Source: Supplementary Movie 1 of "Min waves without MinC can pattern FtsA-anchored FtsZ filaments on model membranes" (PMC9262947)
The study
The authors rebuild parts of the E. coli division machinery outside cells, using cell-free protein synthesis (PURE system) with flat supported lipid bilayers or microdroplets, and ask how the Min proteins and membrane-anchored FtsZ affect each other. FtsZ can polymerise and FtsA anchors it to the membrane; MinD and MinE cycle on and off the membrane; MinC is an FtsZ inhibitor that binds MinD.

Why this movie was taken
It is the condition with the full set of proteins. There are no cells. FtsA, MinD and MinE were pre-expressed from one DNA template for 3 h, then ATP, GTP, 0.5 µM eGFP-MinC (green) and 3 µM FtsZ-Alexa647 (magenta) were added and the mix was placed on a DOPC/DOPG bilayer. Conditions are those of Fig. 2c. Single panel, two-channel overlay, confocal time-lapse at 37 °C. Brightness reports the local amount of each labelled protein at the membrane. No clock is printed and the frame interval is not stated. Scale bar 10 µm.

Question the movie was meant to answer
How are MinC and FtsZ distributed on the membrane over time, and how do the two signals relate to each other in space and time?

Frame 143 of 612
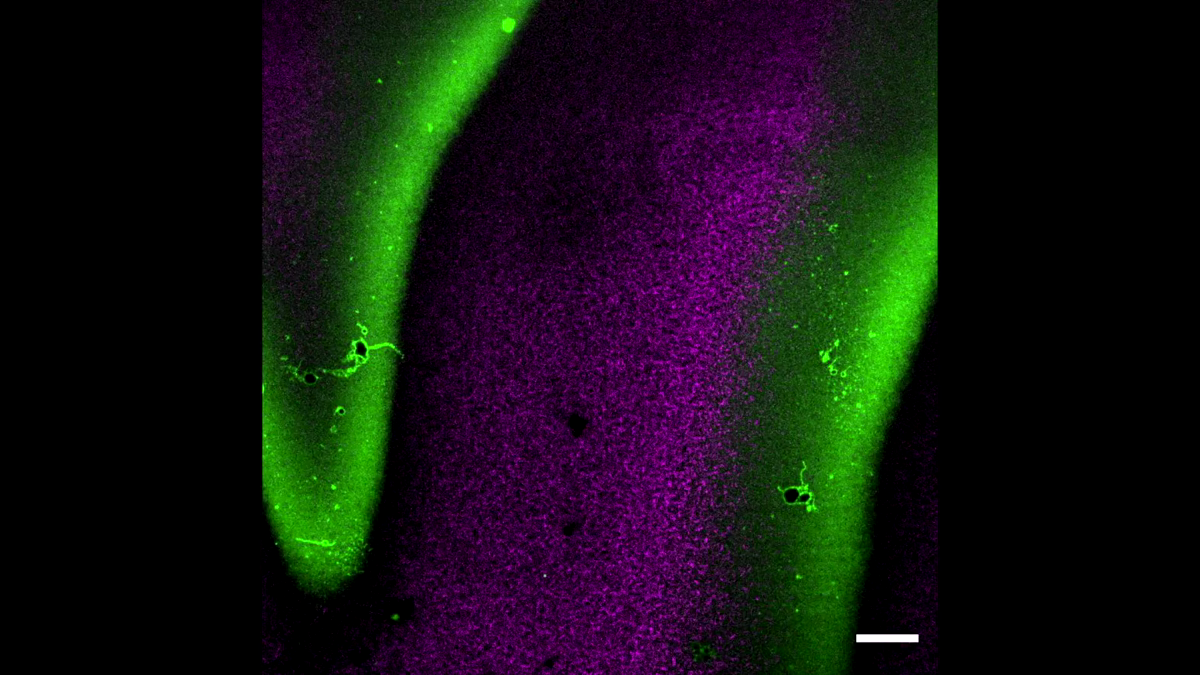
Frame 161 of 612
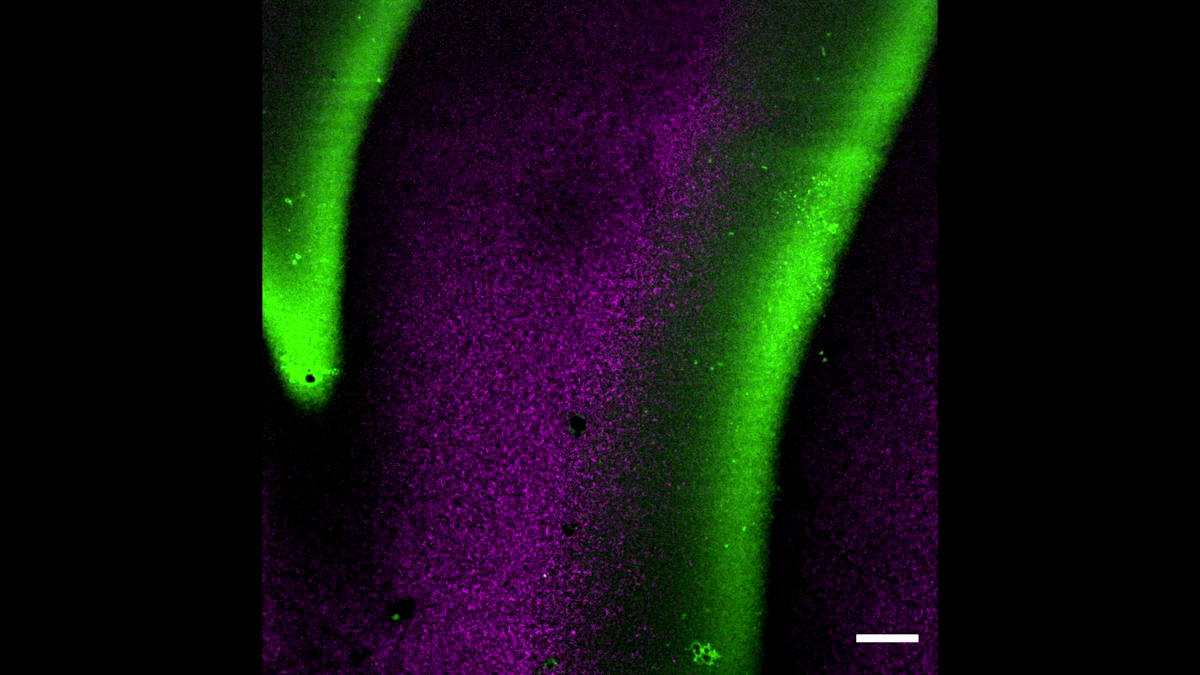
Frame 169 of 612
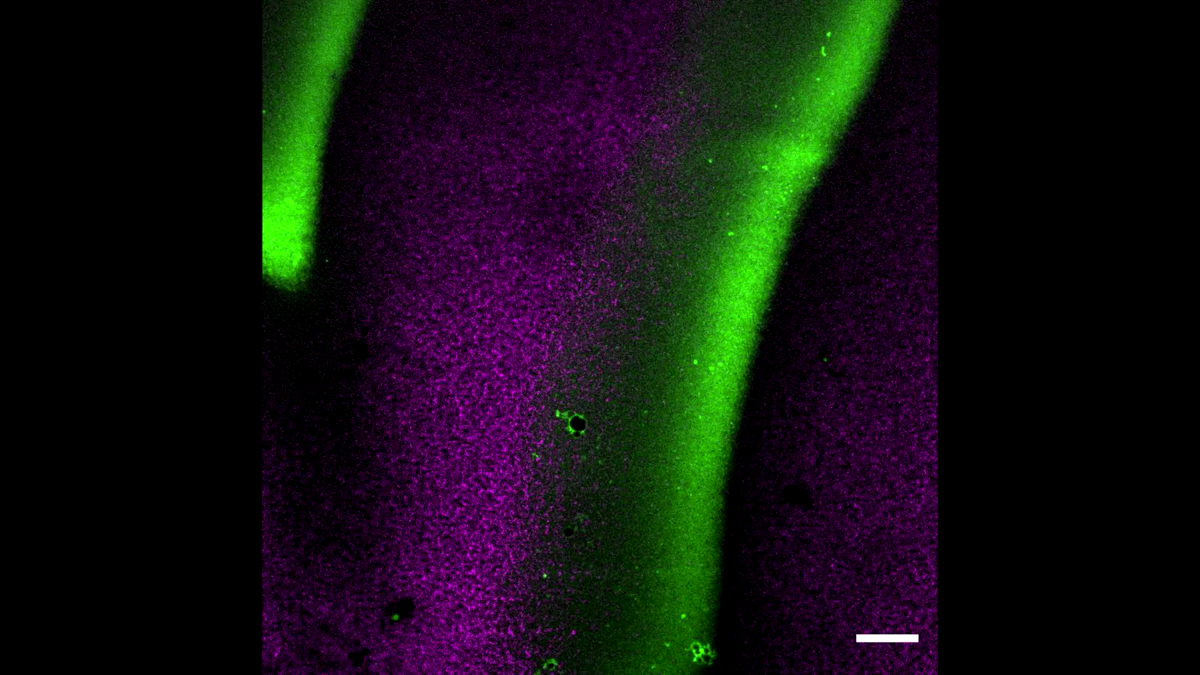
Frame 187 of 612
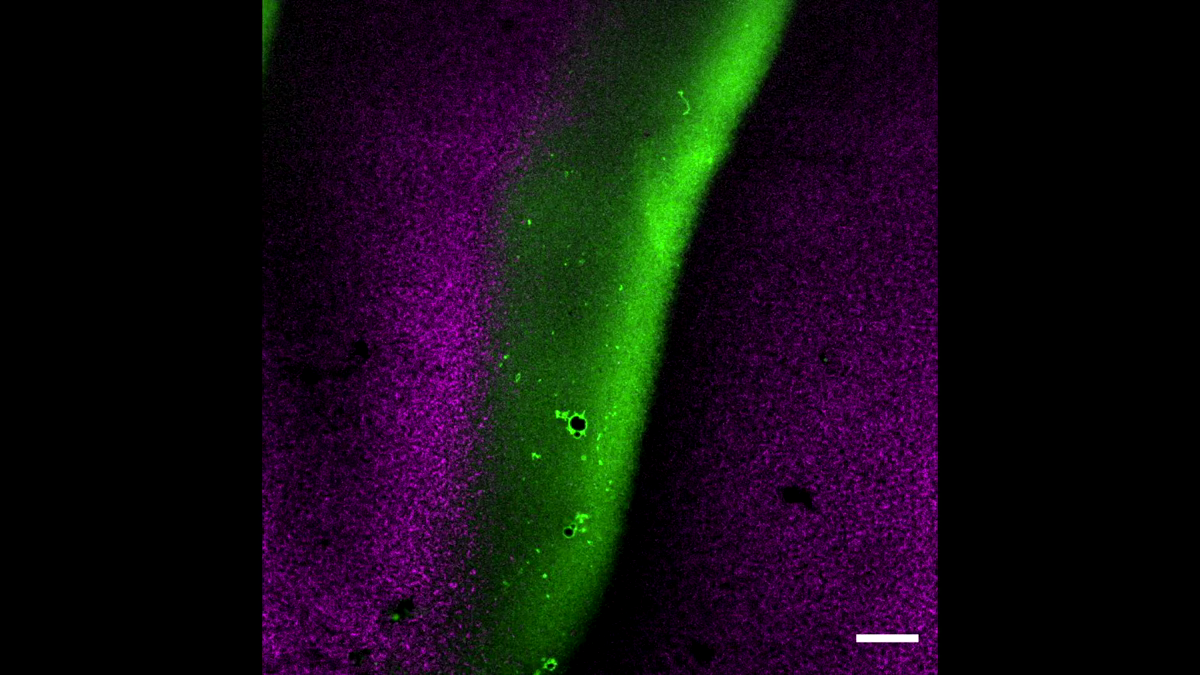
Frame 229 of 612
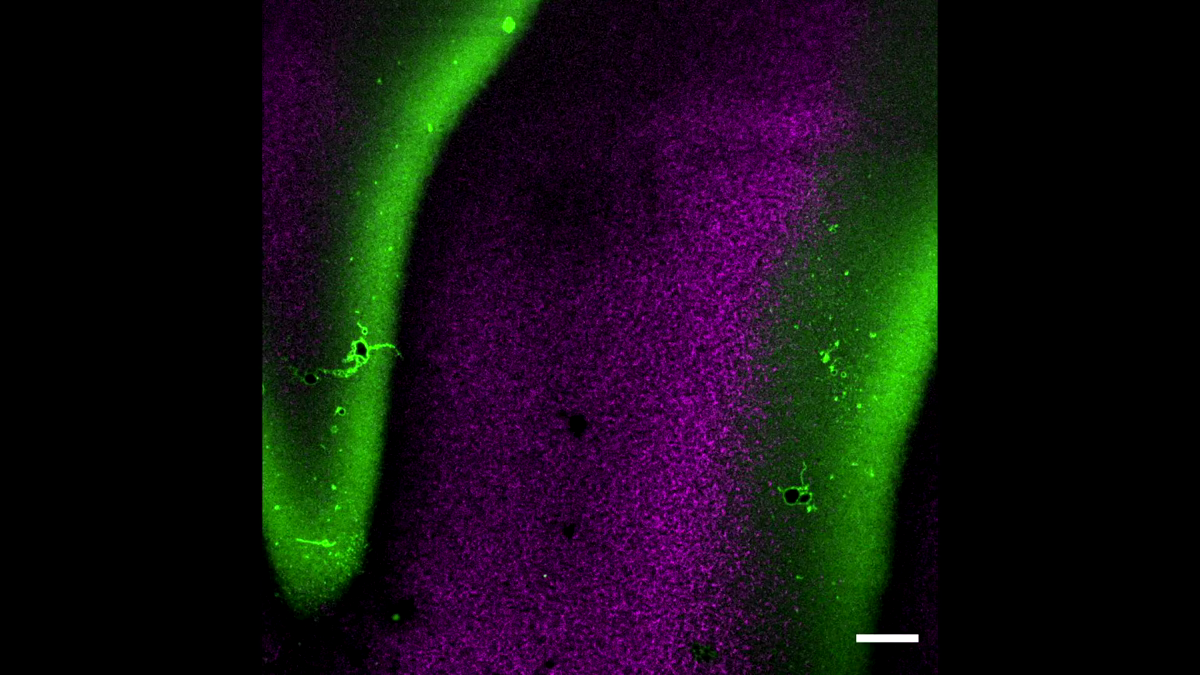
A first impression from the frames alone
A fixed round membrane patch binds MinC early, releases it late and regains little FtsZ, and distorts each wave. Frames show the same round FtsZ-poor area between waves (161, 247, 340, 425, 529, 605). MinC spreads into it ahead of the general front (271, 357, 461, 560), and a MinC bulge lags there while the rear below has cleared (296, 399, 487, 590). Optical shading should dim both channels, not favour one. Inference: local lipid composition, membrane damage, lost FtsA anchoring, or an earlier bleached or illuminated spot. The roundness makes a deliberate or accidental light spot plausible.

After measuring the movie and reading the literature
FtsZ-poor membrane spot holds MinC slightly longer
In one movie, a fixed, soft-edged spot about 15 µm wide on an artificial membrane regains less FtsZ after each Min wave and releases MinC slightly late, and ordinary places in the same field follow the same rule more weakly: less FtsZ goes with earlier and longer MinC.

What cannot be tested comes first: no lipid or FtsA label, stage move or acquisition log is available, so the cause of the spot and the direction of effect are inferred. There is one spot, in one field. The claim that it takes MinC unusually early did not hold: the front is early in 5/5 cycles, but within the spread of 116 ordinary sites.

The spot itself is real. In this cell-free mix, Min waves sweep a flat membrane and FtsZ regrows behind each one. In all five cycles FtsZ recovers to 46-57 in the spot against 75-81 around it. The spot is fixed, soft-edged and about 15 µm across. Its FtsZ deficit and MinC excess lie beyond all 116 control sites. MinC leaves late in 6/6 passes, beyond all controls, but by only 0.13 image, about 1% of a period. The large bend seen by eye is mainly a broad bend of the wave across the upper field.

The spot is the extreme of something wider. A bowed stripe, a bent line and a top strip also have low FtsZ and high MinC. At 92 overlapping sites well away from the spot, less FtsZ goes with an earlier front (+0.67) and a later rear (-0.52). That trend predicts the spot's front (-0.22, measured -0.17) but only part of its rear delay (+0.05, measured +0.13).

The simplest reading is an uneven bilayer that holds less FtsA-FtsZ in places, with MinC/MinD filling in. Curved neighbouring marks favour a wash or deposition origin. Some findings do not fit neatly: the spot's MinC excess rises late in the movie while its FtsZ ratio stays level, and the raw field-wide link is modest (-0.40). Far-red shading could deepen the dark spot, and the constant recovery ratio suits it, but it cannot brighten MinC or delay its rear. An earlier light spot cannot be excluded; Methods describe no bleaching, and apparent fading depends on the reference ring.

The paper shows this spot in Fig. 2c without comment and another fixed FtsZ-poor area with blinking MinC in Fig. S3a. It links FtsA-FtsZ to Min wavelength, and its review file names local bilayer differences as a source of varied patterns. PMC6158289 found Min waves unaffected by mCh-MTS cargo. What is left as new is a local, within-field measurement in one movie. Three other bilayer movies show no mark at that position, and the relation was not tested in them. Interest is low.

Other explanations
1. Earlier light exposure (parked beam, bleach spot). For: round soft profile; spot/annulus FtsZ peak ratio creeps up 0.61, 0.62, 0.65, 0.68, 0.70 over 5 cycles, as a fading mark might. Against: on a same-side ring it is flat, 0.54-0.58; neighbouring marks are curved; freely exchanging FtsZ would replace bleached label, so lasting photochemical damage is needed; Methods describe no bleaching step. Cannot be excluded. About 22%.
2. Far-red shading or focus. For: spot FtsZ is a nearly constant 0.57-0.65 of the surroundings through recovery, as multiplicative shading gives; the ratio is higher during the wave (0.80-0.90 from 2 to 1 images before the rear), but a small camera or green background could produce that, so this is not decisive. Against: MinC is brighter, the sharp rear is late, similar inverse relations at other sites, no mark in three other movies. May add to the depth; as sole cause about 8%.
3. Reduced FtsA anchoring with normal lipids. For: FtsZ needs an anchor. Against complete loss: without FtsA, FtsZ travels with MinC in the paper (Fig. 2e), while here FtsZ still anticorrelates. About 12%.
4. Chance wave irregularity. The early front alone could be ordinary field variation; FtsZ depth, MinC excess and rear delay lie beyond all controls. About 3%.

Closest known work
Nearest, opened: PMC9262947 (source). Same: this field in Fig. 2c, fixed FtsZ-poor area in Fig. S3a, FtsA-FtsZ linked to Min wavelength, bilayer unevenness named in the review file. Left as new: the within-field measurement that places with less FtsZ get earlier and more MinC and slightly later release.
PMC6158289 (opened, passages read). Same: MinDE waves pattern membrane proteins, and regulation of FtsZ-YFP-MTS is stronger at lower membrane density and with MinC. Different: Min waves were not affected by the mCh-MTS cargo.
Search results only, not opened: PMC6823393 (cell-free Min regulating FtsA-FtsZ), PMC8155659 (MinD membrane affinity changes wave type), PMC6117030 (geometry and topography).

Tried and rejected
Pixel-wise timing (front -0.21, rear +0.18 image) scattered per cycle because images are sparse against the sharp rear; replaced by tracking edges in space. Straight-looking edges first suggested an imprint of earlier scan fields; tracing showed the arc and line are curved, though tracing of the top edge was irregular and decides nothing. A fading spot depends on the ring chosen. Automatic roundness failed because the region merged with the nearby line (eccentricity 0.69, solidity 0.79), so roundness rests on the eye and the radial profile. Searches on light effects and patterned bilayers found nothing relevant.

